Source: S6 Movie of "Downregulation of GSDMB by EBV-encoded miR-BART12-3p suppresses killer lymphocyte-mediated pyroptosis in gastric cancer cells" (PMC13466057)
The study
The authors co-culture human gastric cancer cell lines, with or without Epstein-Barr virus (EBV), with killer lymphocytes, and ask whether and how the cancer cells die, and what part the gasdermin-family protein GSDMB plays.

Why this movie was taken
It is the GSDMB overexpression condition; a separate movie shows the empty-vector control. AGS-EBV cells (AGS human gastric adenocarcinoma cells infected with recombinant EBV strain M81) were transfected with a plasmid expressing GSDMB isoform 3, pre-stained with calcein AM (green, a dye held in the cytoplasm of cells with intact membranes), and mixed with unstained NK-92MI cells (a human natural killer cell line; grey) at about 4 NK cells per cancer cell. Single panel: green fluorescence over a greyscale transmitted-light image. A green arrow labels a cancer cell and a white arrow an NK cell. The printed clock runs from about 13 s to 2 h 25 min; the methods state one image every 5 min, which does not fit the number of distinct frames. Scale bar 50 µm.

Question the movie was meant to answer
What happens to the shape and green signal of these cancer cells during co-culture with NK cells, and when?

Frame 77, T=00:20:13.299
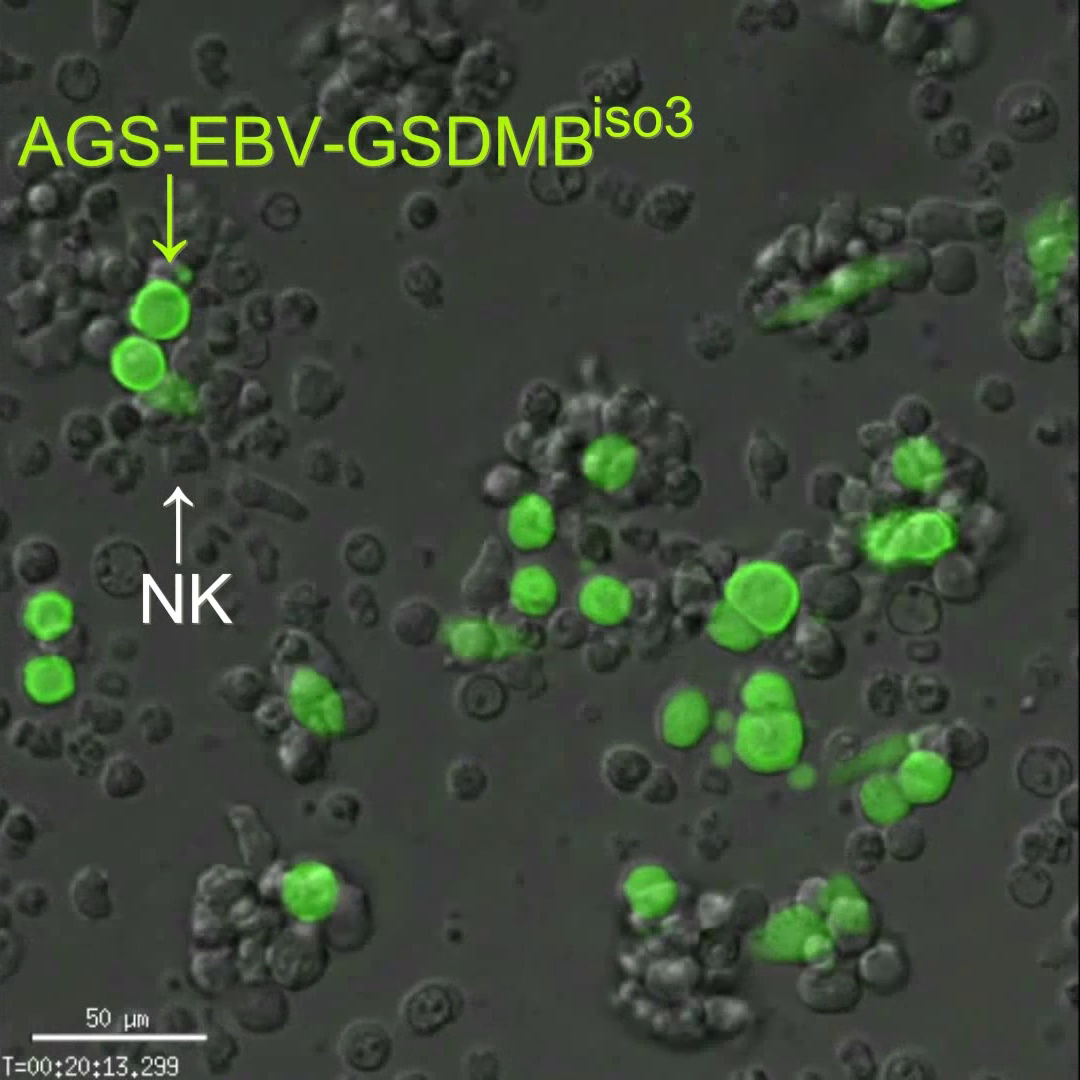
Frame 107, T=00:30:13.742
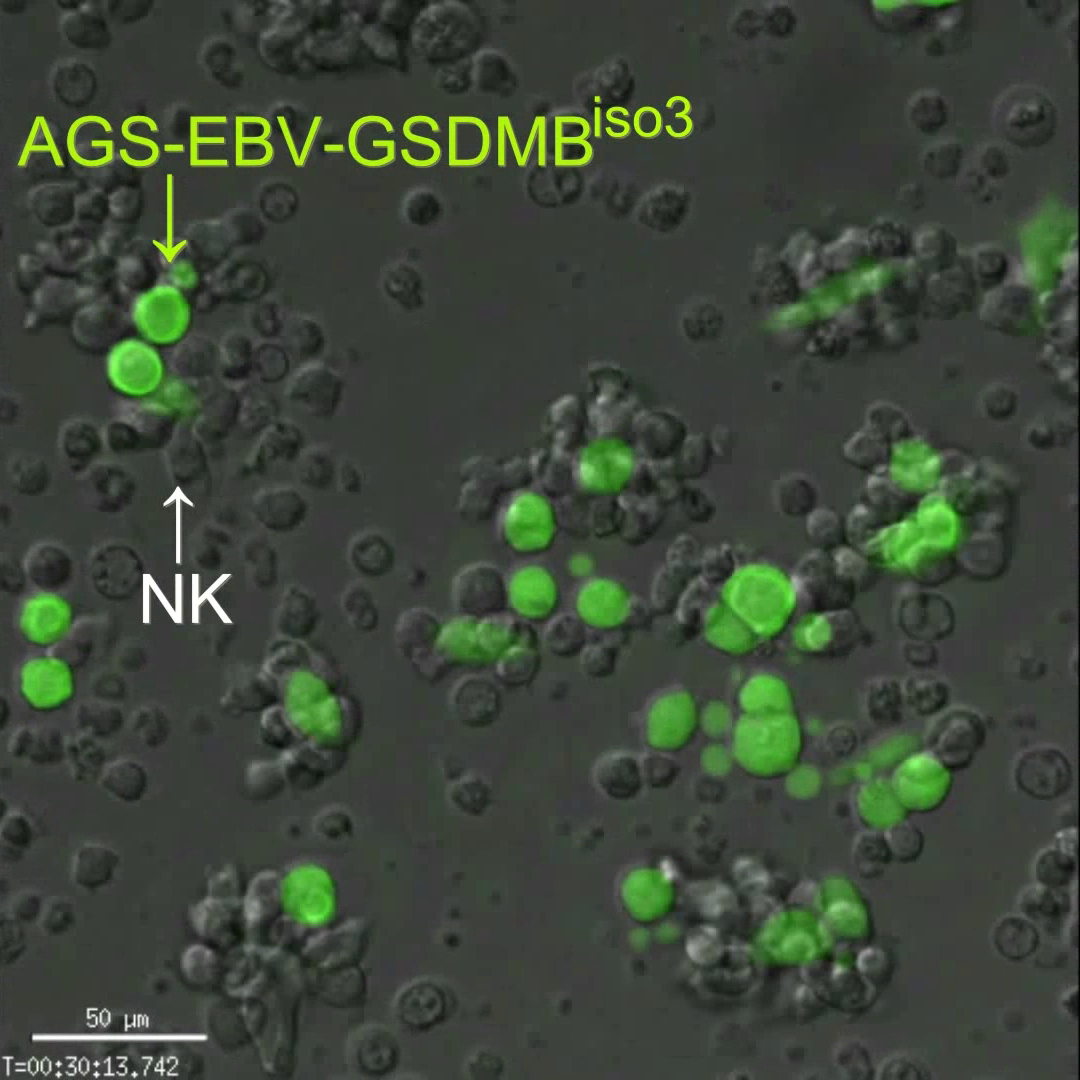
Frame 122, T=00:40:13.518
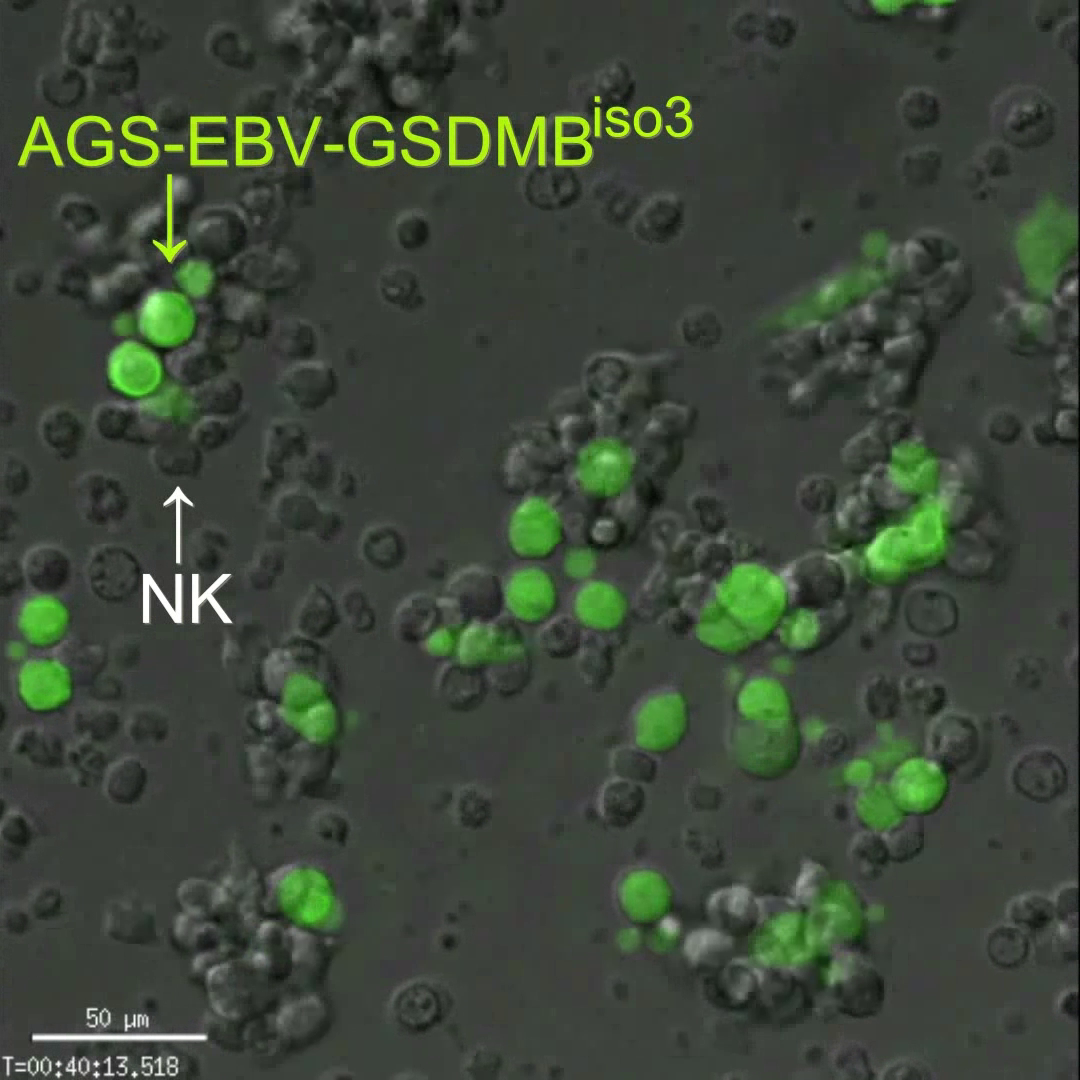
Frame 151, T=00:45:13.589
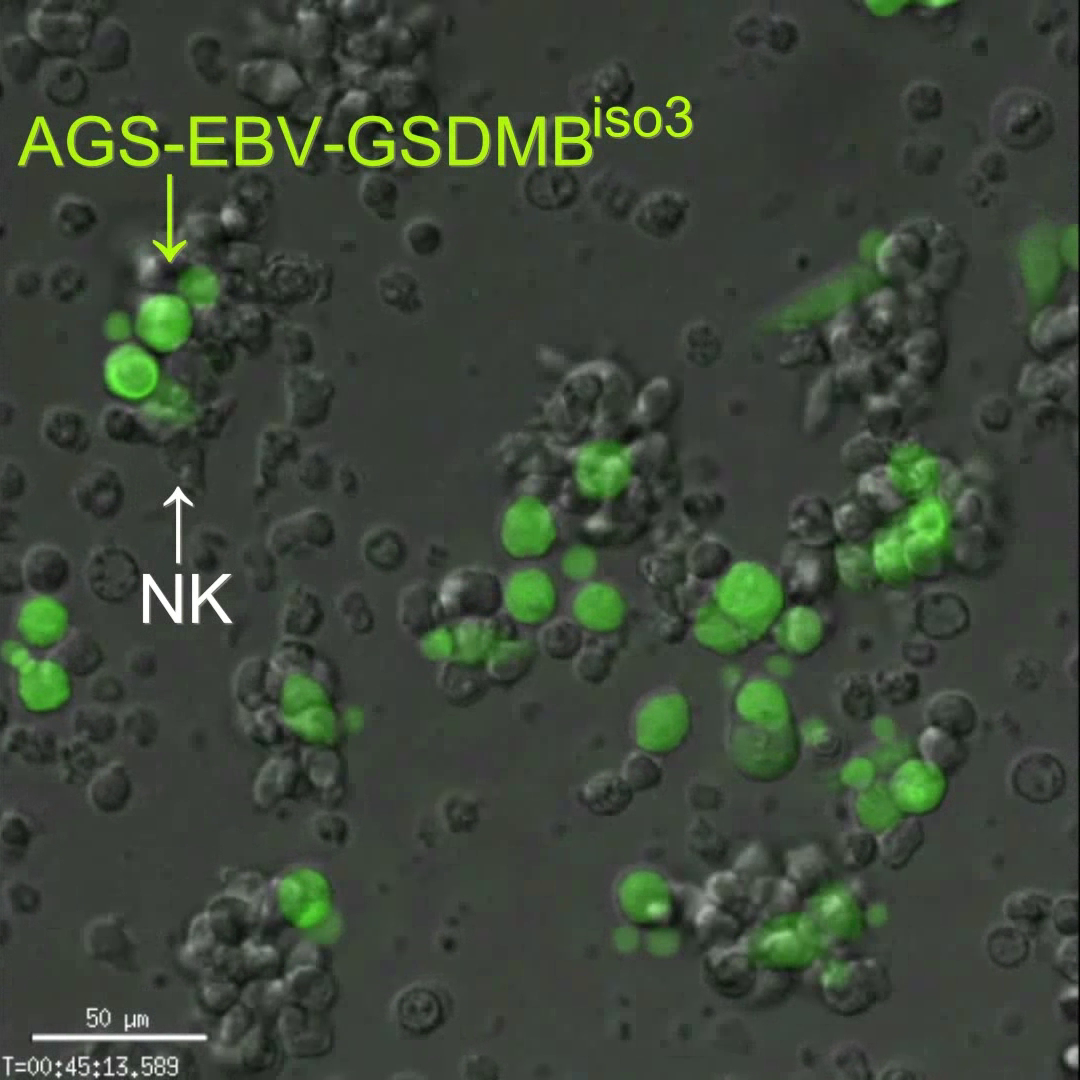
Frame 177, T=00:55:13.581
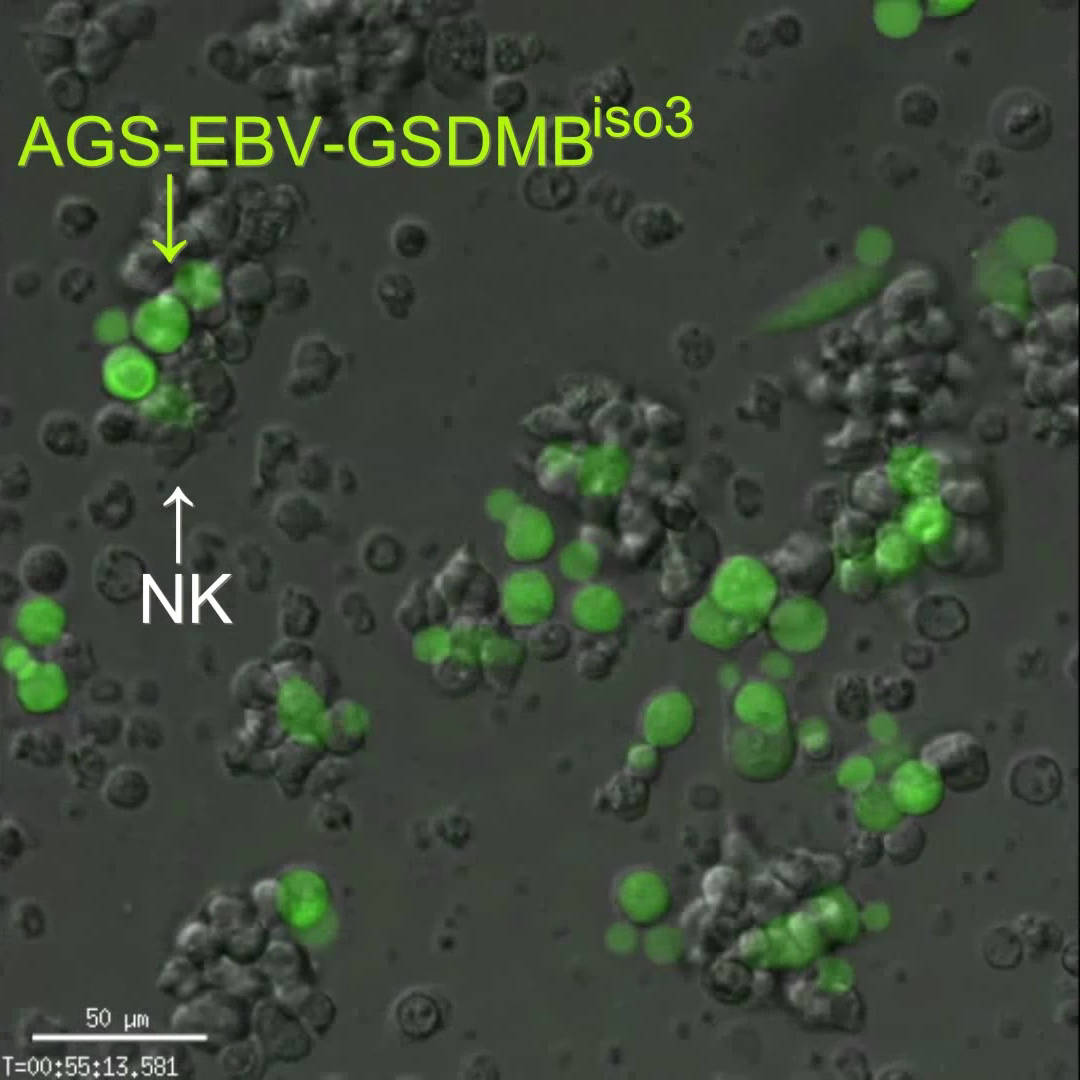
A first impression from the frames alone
Early blebbing and lysis do not follow the amount of visible NK contact and may run opposite to it. Seen: the two-lobed cell, with few NK cells touching it, is the first to show probable blebs (15-20 min) and its lower lobe is the first to lose dye (40 min). The lower single cell lyses by 1 h, after its NK cluster has moved away. The spindle empties with most NK cells off its side, and the left-edge cells bleb by 45 min with little crowding. The arrowed survivor keeps dye despite dense NK neighbours to 2 h 25 min, and the crowded far-side cell keeps bright dye for over an hour. Inference: a brief early hit may be enough, NK cells may leave targets they have committed to die, crowded NK cells may be aggregating rather than killing, or GSDMB overexpression or light may stress cells without NK help.

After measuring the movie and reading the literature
One untouched cancer cell ballooned first
In one movie field the time at which 18 cancer cells ballooned was not predicted by how many killer cells were seen around them, and the first to balloon (1 of 18) had none visibly touching it, but the other three examples offered did have killer-cell contact first.

A killer lymphocyte normally has to touch its target, so a cancer cell that dies with none in view deserves a second look. The deciding control, the same cells filmed without NK cells, is not in the paper's movies, so cause cannot be settled here.

The movie holds 30 images at 5-min spacing. One case, 1 of 18 cells, is clear. A large two-lobed cell has no NK cell on its outline, yet small green spheres appear at its rim by 10 min, grow for 25 min, and its lower lobe loses dye between 35 and 40 min while the upper lobe stays bright. Sudden loss in one lobe beside a bright one points to membrane failure, not bleaching.

The other three examples fall away on tracking. The spindle was covered by NK cells from 5-10 to 35 min and blebbed as they left. The lower single cell had NK neighbours for its first 25 min. The left pair share an NK cell wedged between them. The arrowed 'survivor' has a bleb-like sphere by 15 min; only its partner is slow. And the oval cell next to the two-lobed one, equally untouched, waits until 45-50 min and keeps dye to about 105 min.

Across 18 cells, contact in the first 15 min does not predict bleb time (rho -0.18, p 0.48), nor dye loss in 13 (rho 0.19, p 0.53). Removing the two-lobed cell gives -0.37 (p 0.15), leaning towards more contact, earlier bleb. So 'runs opposite' is not supported. This is one field, in projection, with bleb times read by eye, and a moderate relation could be missed.

The untouched event was not clearly repeated in 4 other movies. Isolated cells in the SNU719 GSDMB movie and edge cells in S1 balloon with little contact, but NK cells were near. Empty-vector and miRNA-inhibitor cells make no large early balloons.

I favour early or out-of-plane NK hits followed by a variable lag, with crowding a poor proxy (about 50%). No such hit on the two-lobed cell was seen. It fits PMC8410835, where killer T cells show hours of lag and many ineffective contacts, though there more contact raised killing. The main rival is light or dye stress: death under the microscope looks faster than off it (S1 bright area zero at 60 min against about 35% Annexin-positive at 2 h), but the flow gate excludes cells that lost calcein, and the empty-vector movie argues against it. Leaky GSDMB is disfavoured by the uncleaved no-NK lane.

The paper plots percent pyroptotic cells only, not contact.

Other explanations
1) Light/dye stress adding to or triggering ballooning. Needed test, NK-free cells under the same exposure: not available. FOR: untouched two-lobed cell; S1 dye loss is near-synchronous, bright green area 0.66 of start at 40 min, 0.15 at 50 and 0 at 60, whereas off-microscope AGS + NK shows about 35% Annexin+ at 2 h and about 29% LDH release at 4 h (Fig 1B,F); in S6 nearly all cells are dim by 2.4 h against about 32% LDH release and 60% viability at 4 h (Fig 4D,E). Caveats: flow is gated on calcein-positive cells, so it misses lysed ones; bleaching also lowers bright area; dishes differ from wells. AGAINST: S5, with bright calcein, makes no large early balloons; the oval beside the two-lobed cell waits 35-40 min longer. About 25%, more likely as contributor than sole cause.
2) Overexpressed GSDMB leaking without NK cells. AGAINST: no cleavage without NK cells in the blot, and S1 balloons without overexpression. About 7%.
3) Soluble granzyme/perforin or attack particles reaching untouched cells. No marker; about 10%.
4) The two-lobed spheres come from another cell. Unlikely: several grow in place over 25 min at its rim. About 5%.
Crowded NK cells aggregating rather than killing: NK clumps do form, but crowded cells also bleb, so this does not explain the result. Remainder (about 3%): other.

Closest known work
PMC8410835 (opened in passages) is nearest: killer T cells, lag between binding and death 1.8 +/- 1.5 h, contact lasting minutes to hours, 15% of killers repeatedly touch without killing, and death depends on accumulated hits. Same: visible contact and death are loosely coupled in single cells, with a long lag. Differs: T cells, apoptosis, and there more cumulative contact raises death; it also mentions attack particles from transient contact. Left as new: one NK-exposed, GSDMB-overexpressing cell ballooning with no visible contact, n = 1. PMC7386628 (search abstract only): delayed-onset multi-hit killing. PMC8718804 and PMC4611486 (search abstracts only): blue light damages imaged cells; not calcein, not gasdermin. Four searches found no test of NK contact amount against GSDMB ballooning.

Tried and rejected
Inverse relation between contact and blebbing: not supported (rho near 0, leaning the opposite way once the two-lobed cell is removed). Splicing/repeat artefact: rejected. Bleaching as cause of the 40-min lobe loss: rejected, the adjoining lobe stays bright. Spindle, lower single cell and left pair as low-contact examples: rejected. S8 isolated cells as untouched repeats: rejected, each had an NK cell near or touching. A first ring-score run failed on a file error, redone in a check. Check: the score ranks the two visibly untouched cells lowest and the covered spindle among the highest.

